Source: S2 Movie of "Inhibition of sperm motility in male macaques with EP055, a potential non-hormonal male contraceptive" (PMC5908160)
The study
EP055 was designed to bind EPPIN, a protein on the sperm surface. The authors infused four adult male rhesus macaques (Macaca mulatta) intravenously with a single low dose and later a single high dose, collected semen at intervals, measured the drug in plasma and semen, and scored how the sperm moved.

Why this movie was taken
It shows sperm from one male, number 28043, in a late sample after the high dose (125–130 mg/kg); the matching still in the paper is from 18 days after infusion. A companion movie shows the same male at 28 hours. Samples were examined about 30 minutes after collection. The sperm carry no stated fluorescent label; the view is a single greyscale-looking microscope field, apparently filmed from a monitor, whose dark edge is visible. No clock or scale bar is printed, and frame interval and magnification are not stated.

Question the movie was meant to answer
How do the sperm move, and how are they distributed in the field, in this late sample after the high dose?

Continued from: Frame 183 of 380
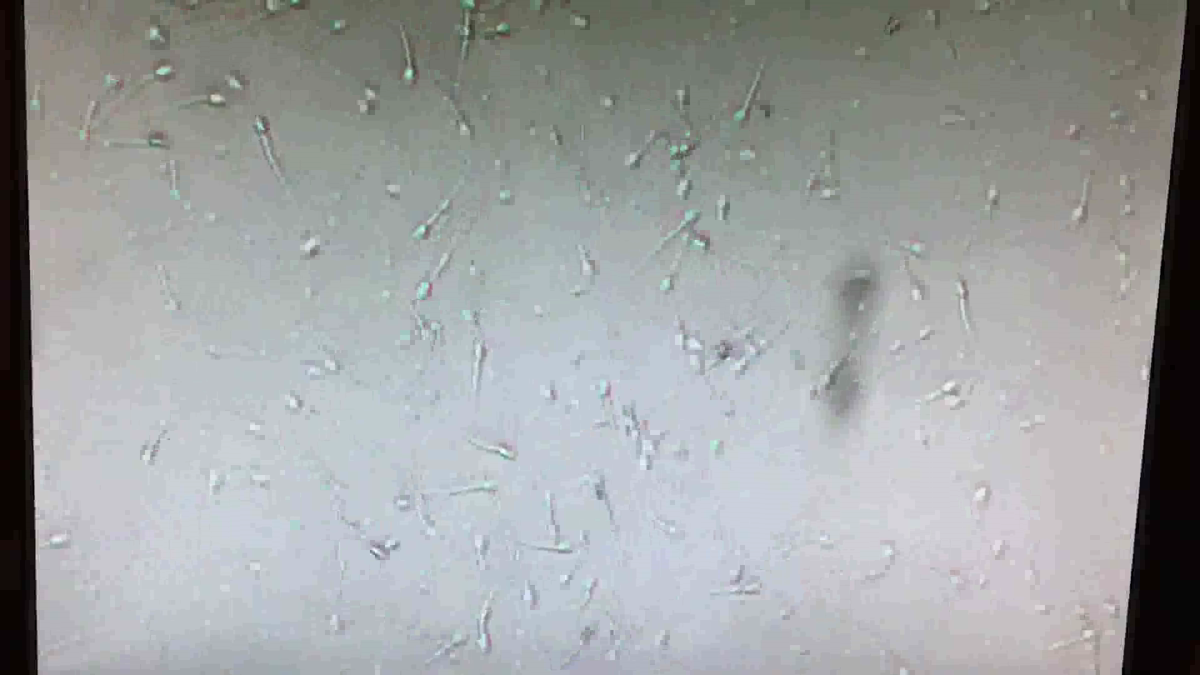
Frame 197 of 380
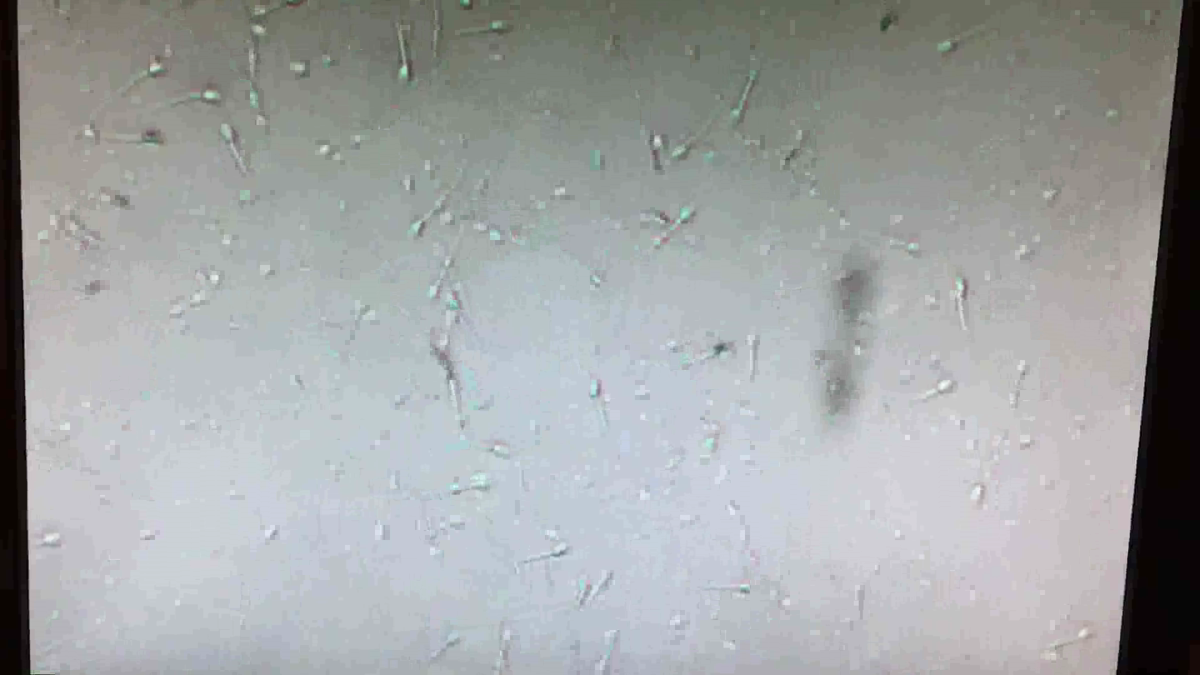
The swimmers disperse again, and both gatherings left open last time come apart. The cluster near the top centre breaks up, and the dark-headed stationary sperm right of centre loses nearly all the companions around it. Most of these contacts were therefore probably crossings rather than firm agglutination. Near the left edge, cells are replaced between almost every view around the same still head, so flagellar beating is probably still powered by ATP in many sperm.

One long-tailed sperm at the upper left behaves differently: beyond the shared drift, it creeps sideways by about one and a half head lengths while its tail keeps nearly the same angle and its still neighbours hold position. It is not advancing head-first. Weak beating against a loose attachment could do this, as could a small local current pushing an inactive cell, so residual EP055 action cannot be read from it. The tipping sperm near the centre still holds its place, although swimmers passing over it blur its outline, so its attachment is longer-lived than these encounters.

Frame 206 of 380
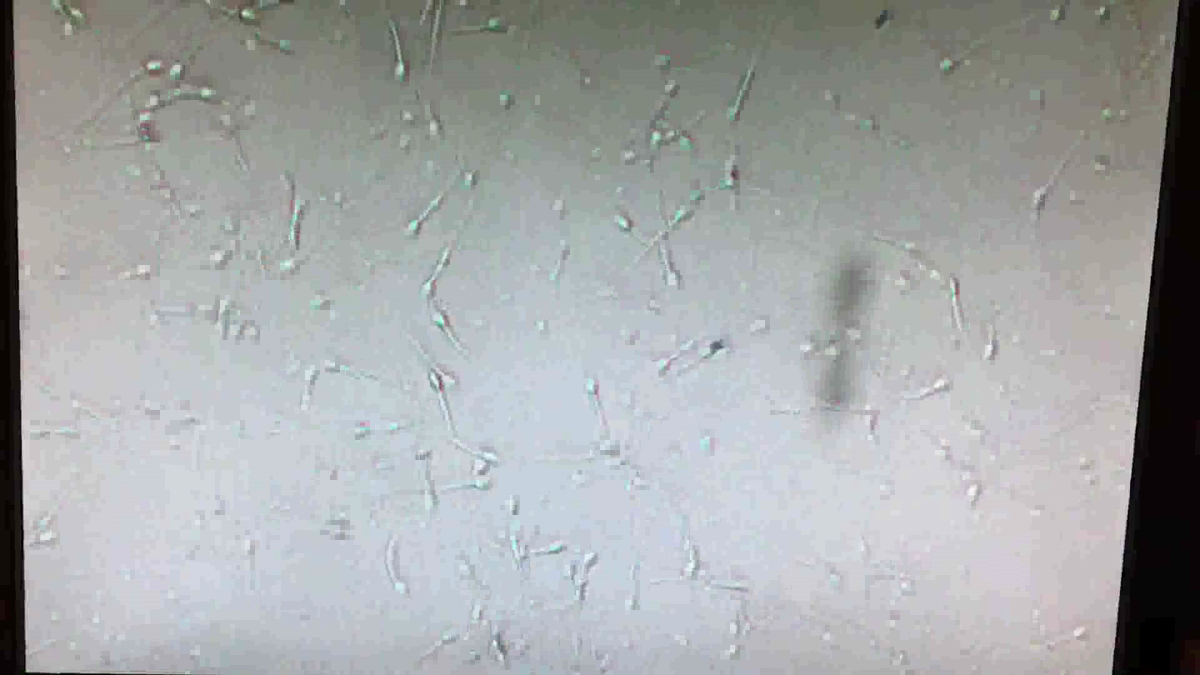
The sperm population is still dominated by active exchange around anchored cells. Near the left edge, a tight group of heads forms mid-interval and opens within a couple of views, leaving an upright sperm that then also shifts. By the end, several cells there show doubled or striped outlines while the stationary cells stay crisp. That is probably fast movement blended between video frames, a sign of beating flagella that does not depend on matching individuals between views. The crowding that appears late is mostly compression refreshing, not new arrivals, and it shows abundant swimmers again.

The dark-headed sperm right of centre and the long-tailed cells near the top hold their poses, consistent with attachment or immotility. A second sperm now lies alongside that dark-headed cell, and another head touches the still one at the left edge. Earlier pairings mostly dissolved, so these are probably passing contacts, but they remain untested. EP055 is not visibly preventing swimming in the active fraction.

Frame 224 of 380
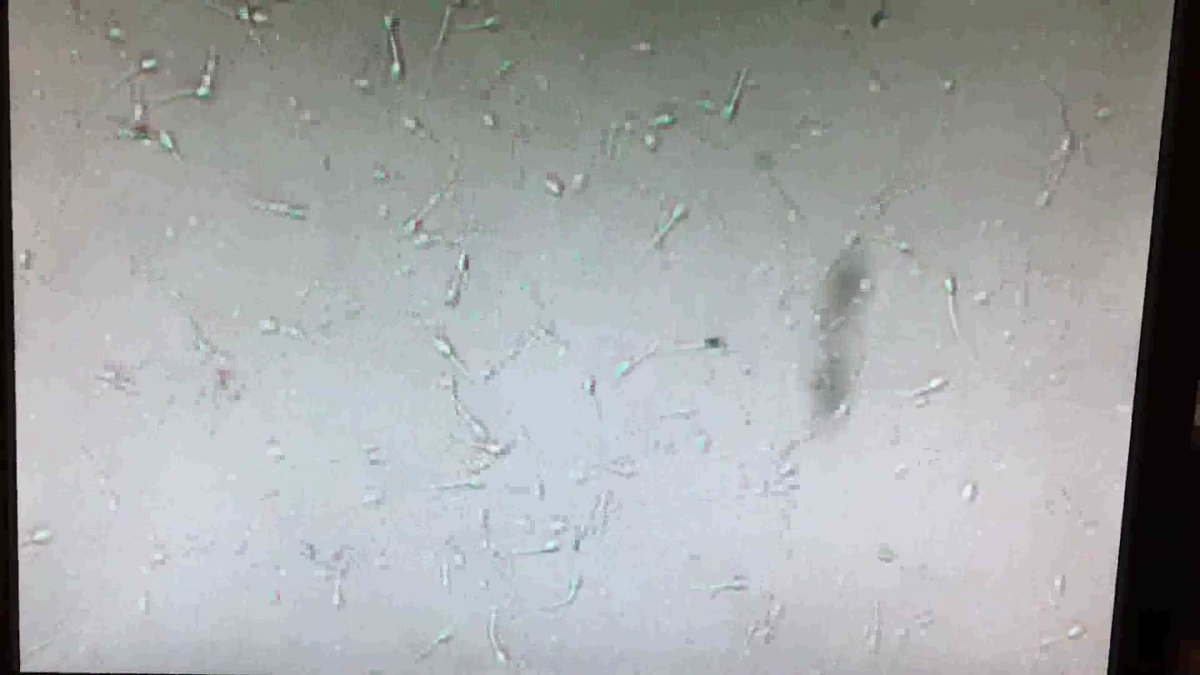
The anchored cells keep shedding their partners, and both contacts left open last time have ended. The head touching the still cell at the left edge is gone almost at once. The sperm beside the dark-headed cell draws head-first away from it, although the pair was briefly hidden in a crowd. The crossing pair above them is also reduced to one sperm holding its place. Lasting EP055-related agglutination is again not supported by these contacts.

The dark-headed cell itself changes again: its head stays put while its tail swings to nearly level and then holds there. The tail has now steepened and flattened more than once, far more slowly than swimmers cross the field, so this is a pivot of the whole flagellum rather than the beat itself. Human sperm tethered by the head turn around the tether when their beat is asymmetric (PMC5680276), which could explain it, though a push from passing swimmers could also turn it. So a fixed head does not prove an inactive tail.

In the left part of the field, a dark, blurred head probably advances over several views with its tail trailing, while the still edge cell stays. The paler field at the end is again mostly compression, not sperm loss.

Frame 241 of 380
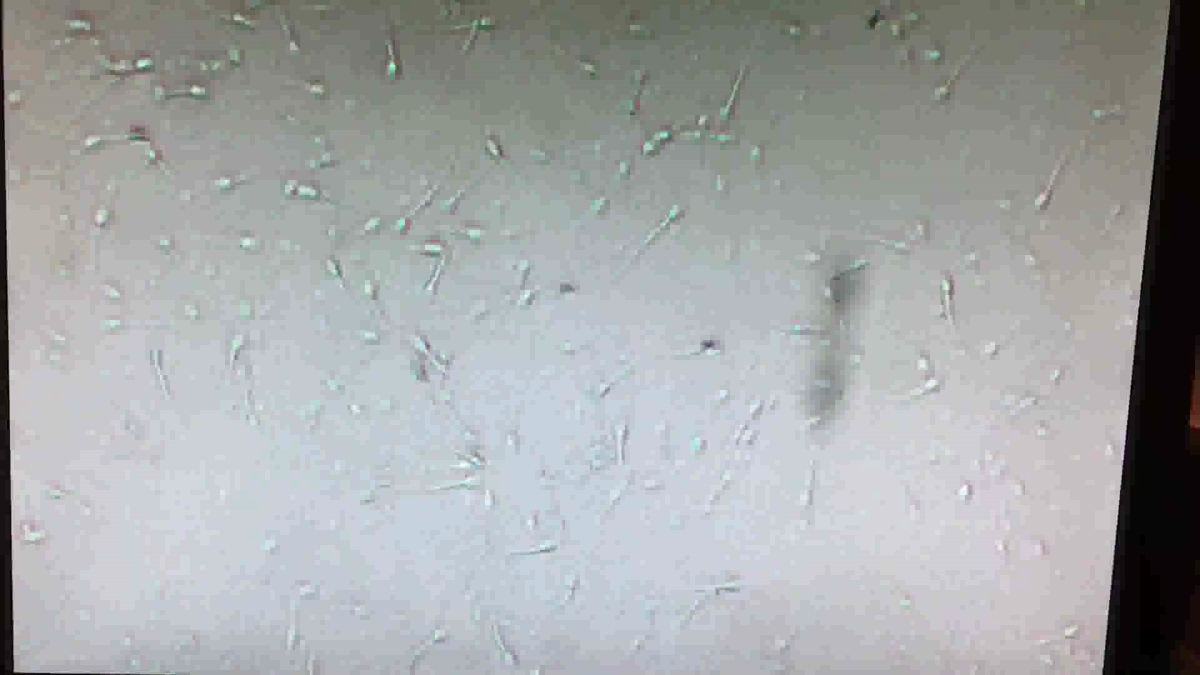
Free swimmers still advance between anchored cells, and one can now probably be followed through several views. Near the left edge, an upright sperm climbs head-first by a few head lengths with its tail trailing, then covers less ground at the end, while the still edge cell moves only with the shared drift. Dynein-driven thrust explains this better than flow; the late slowing could be a turn, a weaker beat or a mistaken match.

Near the upper centre, a crowd forms over a stationary sperm mid-interval and disperses, leaving that cell alone at its old angle, again evidence against durable agglutination. The dark-headed cell right of centre briefly gains a dark-headed neighbour, then loses it, and keeps its flatter tail angle. Dark heads also appear briefly elsewhere, so darkness does not mark stuck or EP055-affected cells; focus or head orientation is likelier. A new row of heads beside the long-tailed still sperm near the top remains untested.

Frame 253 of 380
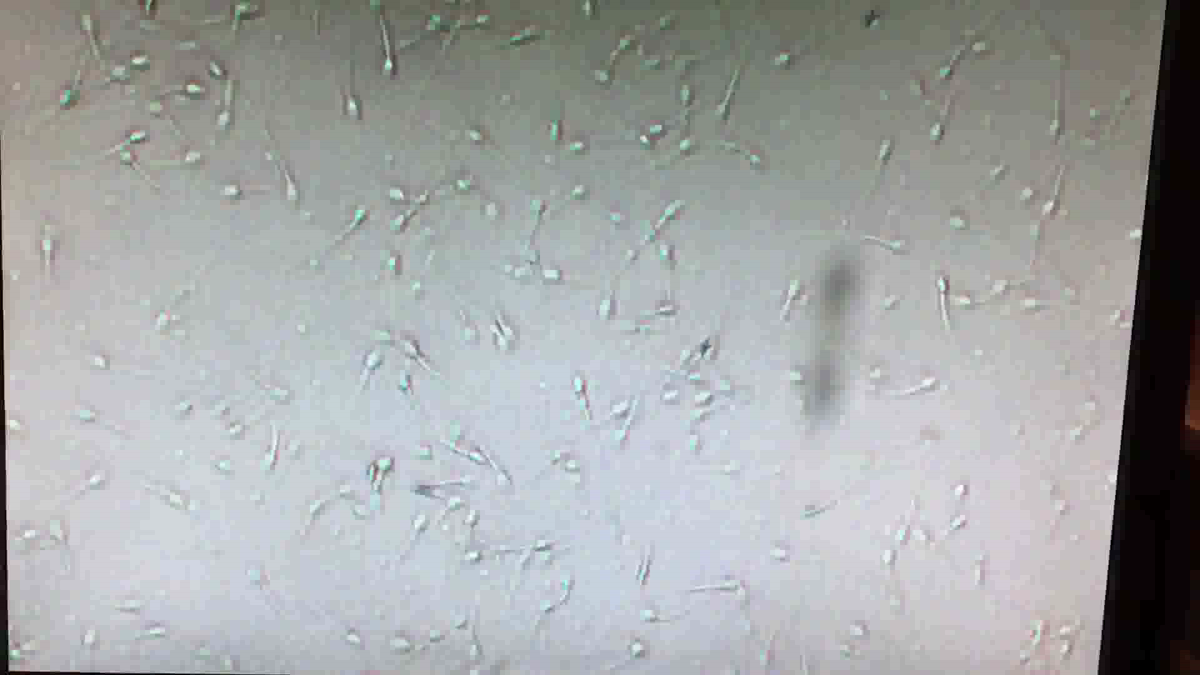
The sperm are still swimming past anchored cells, and the row beside the long-tailed sperm near the top has only partly opened. Some heads have left, but a tight pair at its far end and a curved-tailed cell at the other hold their places throughout. Two cells stuck to the glass side by side could explain that pair as well as adhesion between them, so it does not establish agglutination.

Near the left edge, the climbing sperm is lost among other cells within a few pictures, so its late slowing stays unexplained. The still edge cell stays while most neighbours are replaced, then gains a companion.

At the upper left, the anchored dark-headed sperm turns bright again about mid-interval as its tail swings steeper, while its two neighbours stay bright. Swimmers cross it at that moment and may have nudged it, but the new appearance then lasts, so the cell probably rolled or tilted where it is held. The dark-headed cell right of centre keeps its position, but several heads now surround it, an untested gathering. As compression refreshes, many singly lying sperm reappear in all directions, again fitting dispersal; residual EP055 action in the still fraction remains unresolved.

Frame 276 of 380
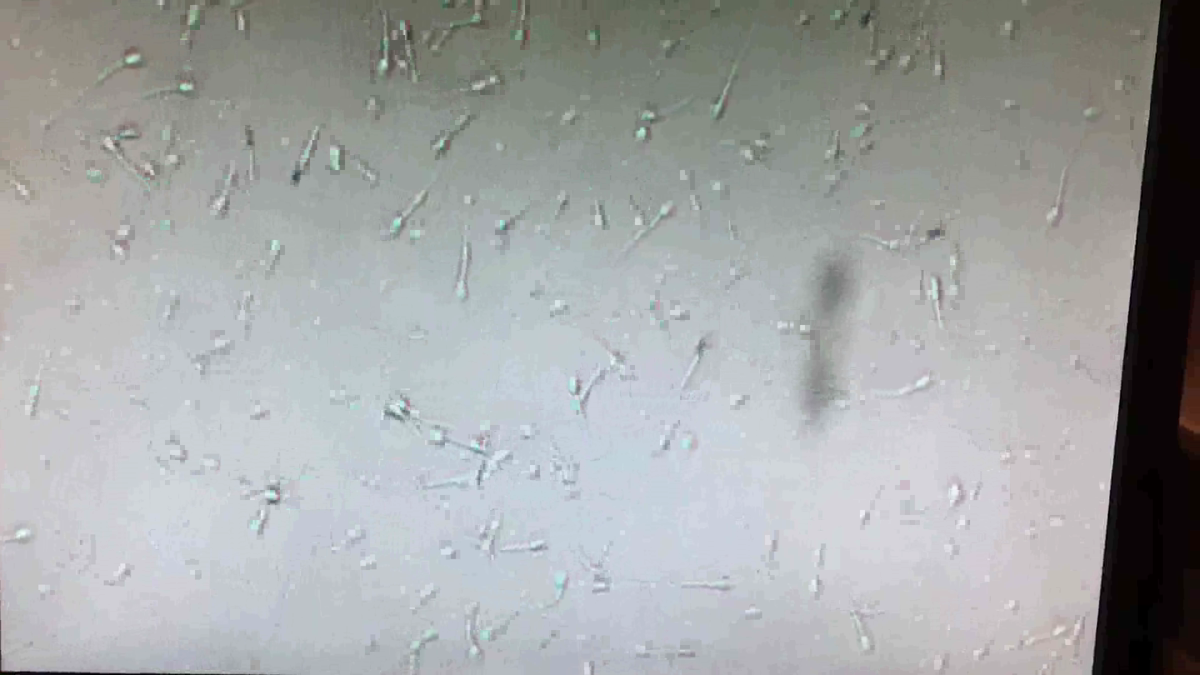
The anchored sperm keep losing their visitors, and two contacts left open last time have ended. The still edge cell's companion leaves almost at once. The crowd around the dark-headed cell right of centre regroups, then clears, leaving that cell alone. Its head stays put while its tail now seems steeper again, which supports attachment at the head with a weakly beating or passively pushed flagellum. The tight pair near the long-tailed top sperm persists, so lasting adhesion or side-by-side attachment to glass remains possible there.

Near the left edge, almost every other cell is replaced. Late on, one sperm probably advances head-first by a couple of head lengths, tail trailing, while the edge cell barely moves; dynein-driven thrust fits this better than flow. Lower in that area, tails now radiate around a dark head. This could be several crossing sperm or blurred beating, and needs time to test. EP055 is still not imposing a population-wide arrest.

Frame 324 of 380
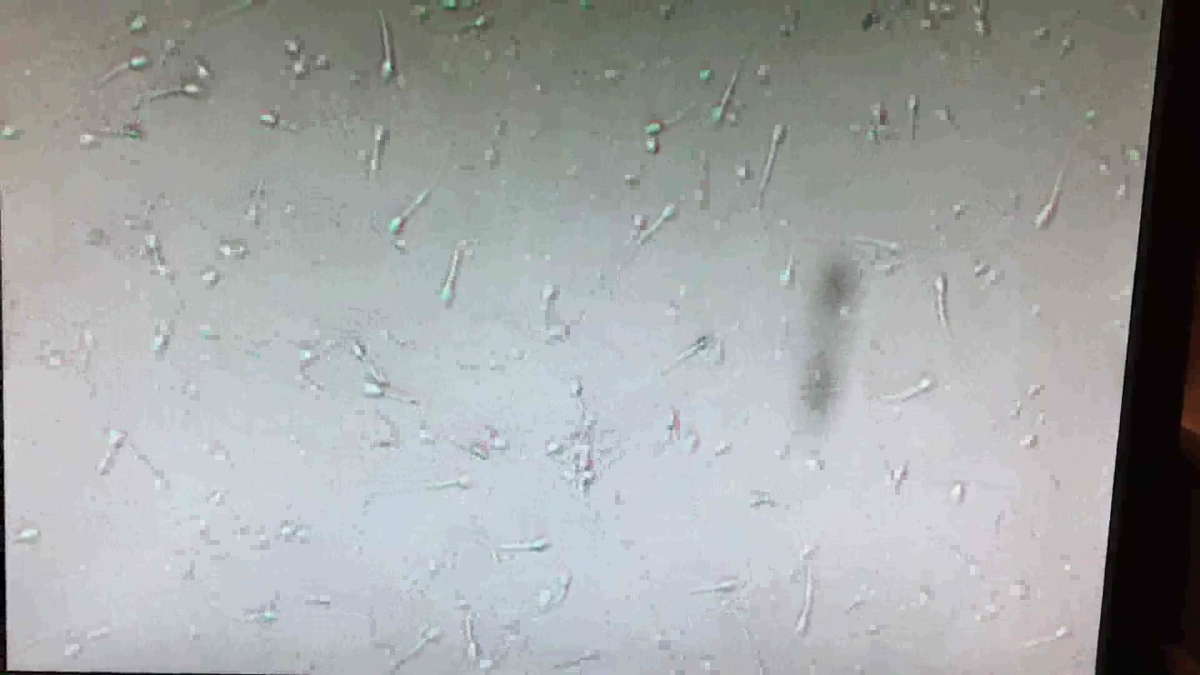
The swimmers keep moving between anchored sperm, and the tails left open near the left edge have parted almost at once. That array was therefore a brief crossing or blurred beating, not stable agglutination. The still edge cell gains a neighbour late on and soon loses it, while nearly every other cell there is replaced; sustained dynein-driven beating probably accounts for this exchange.

The dark-headed sperm right of centre is the clearer case: its head stays put while its tail, steep last time, is flatter again. This back-and-forth makes a single push unlikely and fits head attachment with a weakly beating flagellum, though passing cells could still nudge it.

The tight pair beside the long-tailed top sperm persists, so a lasting bond or side-by-side attachment to glass remains possible. Another close pair further left is down to one sperm. A new central cluster and two tails meeting in a V near the left edge remain untested. EP055 still causes no field-wide arrest.

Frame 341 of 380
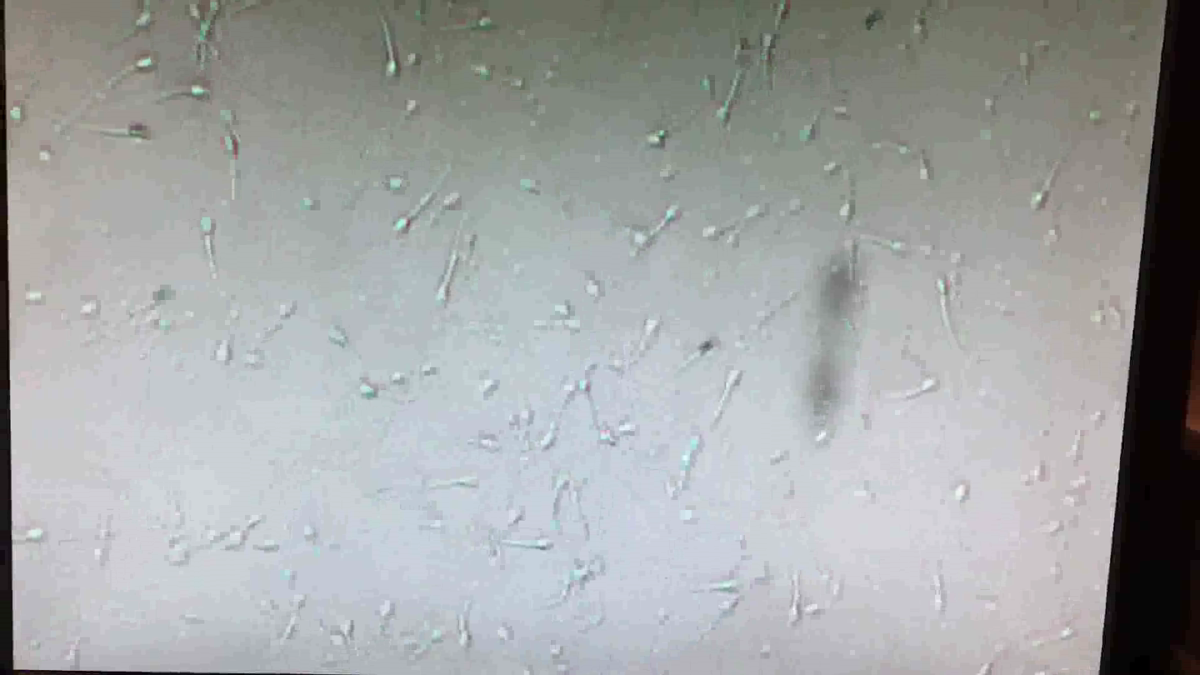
The swimmers keep separating from cells they meet. The central cluster left open last time breaks up and regroups more loosely, and the V near the left edge is gone almost at once. The tight pair beside the long-tailed top sperm, intact for most of the interval, now shows only one clear head. One cell is probably hidden behind the other, since two heads have shared this spot at varying distances since early in the movie; two separately held neighbours fit that better than a firm bond.

Near the left edge, a dark, blurred head advances obliquely with its tail probably trailing, while the still edge cell follows only the shared drift; dynein-driven thrust fits this best. An upright sperm nearby shifts slowly sideways, toward the middle of the field, by more than a head length, perhaps weakly beating or pushed.

At the upper left, an anchored sperm is dark-headed with its tail lying flat, while its two neighbours stay bright, so local tilting or rolling explains this better than refocusing of the whole field. A crossing group above it is untested. EP055's contribution to the still cells remains unresolved.

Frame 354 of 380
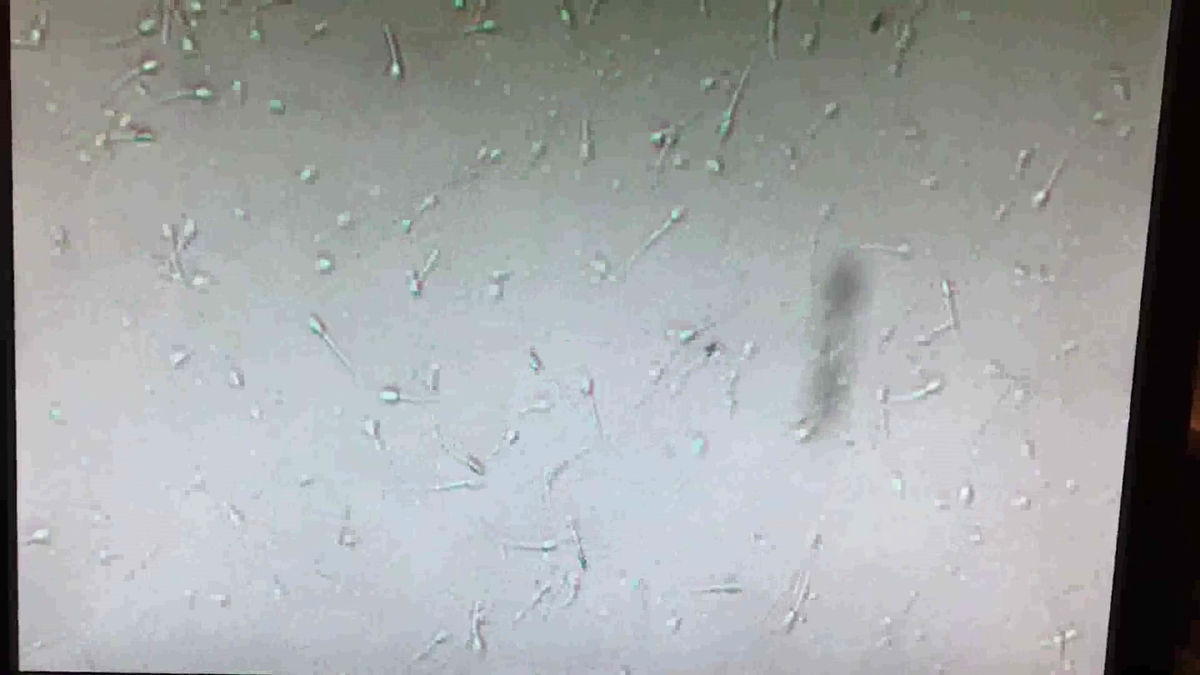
The active sperm now show a range of speeds, from cells replaced between views to slow cells that can be followed. Left of centre, a sperm creeps along its own axis by about a head length or more, head first and tail trailing. A close neighbour shifts the opposite way, tail first. The upright sperm beyond them reverses: after sliding toward the middle of the field it slides back past its starting place, by about two head lengths, and the still edge cell follows only the shared drift. One common current cannot explain these differing paths; weak dynein-driven beating, perhaps with drag from the glass, probably can, and the reversal suggests a cell swaying about a loose attachment. Lower near the edge, another sperm probably descends head-first by a head length or two.

In the centre, the former inverted V is down to one sperm holding its place, again a passing contact. The dark head at the upper left has not clearly changed and its tail still lies flat, though nearby cells confuse the view. New gatherings around the swaying upright sperm and the dark-headed cell right of centre remain untested. Slow swimming alone cannot be assigned to EP055.

